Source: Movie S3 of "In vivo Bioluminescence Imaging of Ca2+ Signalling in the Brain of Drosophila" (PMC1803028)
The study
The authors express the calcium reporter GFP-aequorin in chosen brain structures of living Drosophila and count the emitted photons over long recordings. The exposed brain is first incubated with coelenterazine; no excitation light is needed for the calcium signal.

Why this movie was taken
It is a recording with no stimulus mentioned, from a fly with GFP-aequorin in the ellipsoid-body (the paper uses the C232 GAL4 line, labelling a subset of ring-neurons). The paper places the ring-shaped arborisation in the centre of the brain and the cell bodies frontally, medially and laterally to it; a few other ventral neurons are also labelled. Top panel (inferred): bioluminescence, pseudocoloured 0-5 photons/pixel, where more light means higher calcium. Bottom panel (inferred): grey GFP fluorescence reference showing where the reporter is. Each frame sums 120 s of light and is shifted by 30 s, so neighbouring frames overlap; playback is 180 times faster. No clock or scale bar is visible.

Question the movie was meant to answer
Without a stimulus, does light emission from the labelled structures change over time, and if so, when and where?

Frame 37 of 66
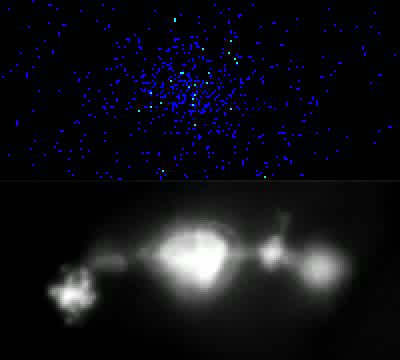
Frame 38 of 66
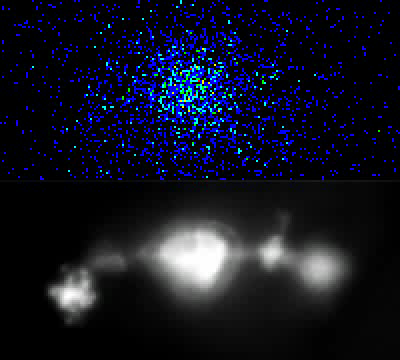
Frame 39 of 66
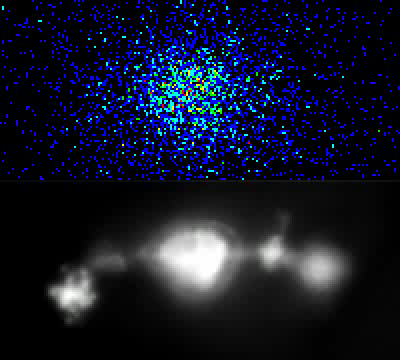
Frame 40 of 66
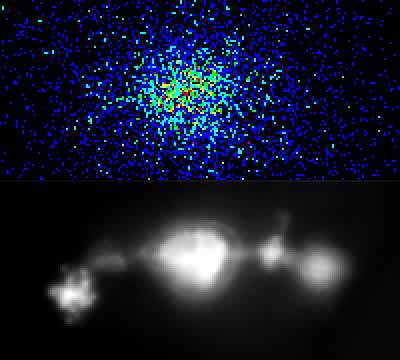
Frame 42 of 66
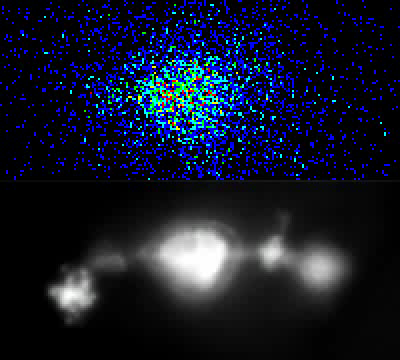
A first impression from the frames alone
A single unstimulated calcium event with a surge under a minute and a decay of roughly ten minutes. The frames show about 35 minutes-worth of sums with a weak glow until frame 37, a several-fold jump at frame 38, then a smooth fall back to the pre-event range near frame 61. After removing overlap, the notes put fresh light at about 2,430 photons per 30 s at frame 38 and falling afterwards. Ordinary spike-linked calcium clears in seconds, so minutes of emission need repeated synaptic volleys, store release or failed clearance. Inference: many ring neurons entered a shared long-lasting state, perhaps a sleep-drive-like or arousal-like state, since ring neurons are linked to such states in other work, or a preparation-induced depolarisation. The movie separates none of these and shows the event once.

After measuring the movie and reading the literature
Ten-minute unprompted calcium flare in fly brain ring
In one event in one fly, with no stimulus stated, labelled nerve fibres in a central brain ring lit up with calcium within a minute and faded over about ten minutes, while the labelled cell bodies stayed almost dark.

The decisive causal tests are missing: one event in one fly, no blocker, no repeat and no event log. What follows is a measured description with an untested cause.

Ring neurons send processes into the bulbs and the ellipsoid body, the ring at the centre of the fly brain. Movie S3 records light from a calcium reporter in these cells with no stimulus stated. I decoded the photon pixels and removed the overlap between frames.

The flare is real. For about 19 minutes the brain gave roughly 85 photons per 30 s, with no ramp just before onset. One bin then reached 430 and the next 2,440. Emission fell quickly at first, then more slowly, reaching its earlier level about 9.5 minutes after the peak. The first reader's timing is right, although frame 1 is a copy of frame 65.

The light came from the ring and both bulbs. With matched regions and scatter control, cell bodies added 0.7% (left) and 0.2% (right) of the ring signal. After KCl in movie S2, from the same line and possibly the same fly, they added 37% and 32%. The left excess, 52 +/- 19 photons, means nearly dark rather than silent. Ring light after KCl decayed with a time constant of 13-16 s, so the reporter is not slow. Background scaled roughly with the source, against a light leak. Baseline was unchanged afterwards, against exhaustion of the reporter, although repeated KCl responses do shrink in Figure 1B.

The best reading is a long calcium elevation largely in ring-neuron processes. The paper offers an analogy in other neurons: the delayed nicotine response of mushroom-body lobes, reduced by thapsigargin but not by tetrodotoxin. That response rises slowly, so the match is incomplete. Local depolarisation of a desheathed, perfused brain is a serious rival; fly brains show potassium surges under ouabain, although untreated flies stay stable. A perfusion disturbance is possible. Nothing supports a sleep or arousal state.

The left half of the ring was favoured early. The bulbs did not visibly move, but this is one event and stays secondary.

The source paper mentions spontaneous activity here in one sentence, citing this movie, and its figures plot only KCl responses for this structure. The time course and the near-dark cell bodies are what is left as new. Related work uses drug-evoked responses, and one study saw no unstimulated activity in mushroom bodies. Minocci et al. 2013 could not be read. None of the five other movies opened tests recurrence fairly. This is a modest lead of a known kind, to be tested by long recordings of many untreated flies with blockers.

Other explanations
1. Preparation-induced local depolarisation or loss of potassium balance (about 0.3). For: abrupt onset, minutes-long recovery, desheathed perfused brain; potassium surges occur in ouabain-treated or anoxic fly brain. Against: untreated flies there stayed stable; bath KCl lights cell bodies at 32-37% of the ring signal, here under 1%. A rise confined to neuropil is not excluded.
2. Unlogged perfusion change or disturbance (about 0.15). For: continuous gravity perfusion from several reservoirs and no event log. Against: the caption calls it spontaneous.
3. Light leak or detector artefact (under 0.03): the setup is in a light-tight box, the light keeps the ring-and-bulb shape, and background scales with the source.
4. Aequorin consumption shaping the decay (about 0.1 as main cause). For: successive KCl responses shrink in mushroom bodies (Figure 1B), which may reflect consumption, and S3 baseline drifts down over the first 15 min. Against: baseline is not reduced after the event.
5. Summing artefact (under 0.02): unmixed bins still show about 19 bins of emission.
6. A train of short bursts rather than one sustained rise: undecidable at 30 s.

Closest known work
Nearest: PMC1803028 (opened, source). Same: reports spontaneous ellipsoid-body activity and supplies this event. Left as new: its time course, and the near absence of cell-body light, opposite to the KCl pattern.
PMC9048027 (opened passages): same method in R2, R5 and E-PG neurons with ring, bulb and cell-body regions; responses are evoked by nicotine or picrotoxin and averaged over 200 s; no spontaneous ten-minute event in the passages read.
PMC4596083 (opened passages): mushroom bodies; no basal or oscillatory activity without stimulus, but IBMX-induced 'spontaneous' responses in 4 of 10 flies. This counts against spontaneous events being a general feature of the preparation. It cites Minocci et al. 2013 for spontaneous activity in neurons and glia, which I could not find: the main gap.
PMC3236231 (opened passages): triggered potassium surges in fly brain, measured by electrode.
PMC9899086, PMC9270026, PMC10523840 (not opened): ring neurons and sleep.

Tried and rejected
Light leak: rejected. Overlap smear: rejected after unmixing. Saturation: minor. Ramp just before onset: not seen. Single exponential: poor fit; double exponential did not converge. Unequal cell-body regions in S2 and S3, a flaw in my first version: repeated with matched regions and five alignments; near absence holds, but a weak left excess of 2.7 sigma remains. Left-to-right spread: left share shift is clear. Bulb centroids stay within about 1.5 px horizontally while the ring's left edge moves up to 9 px and its right edge 6 px, which speaks against whole-brain movement, although centroids in fixed windows are insensitive to small shifts; kept as secondary. Frame 1 as the start of recording: rejected, it copies frame 65.

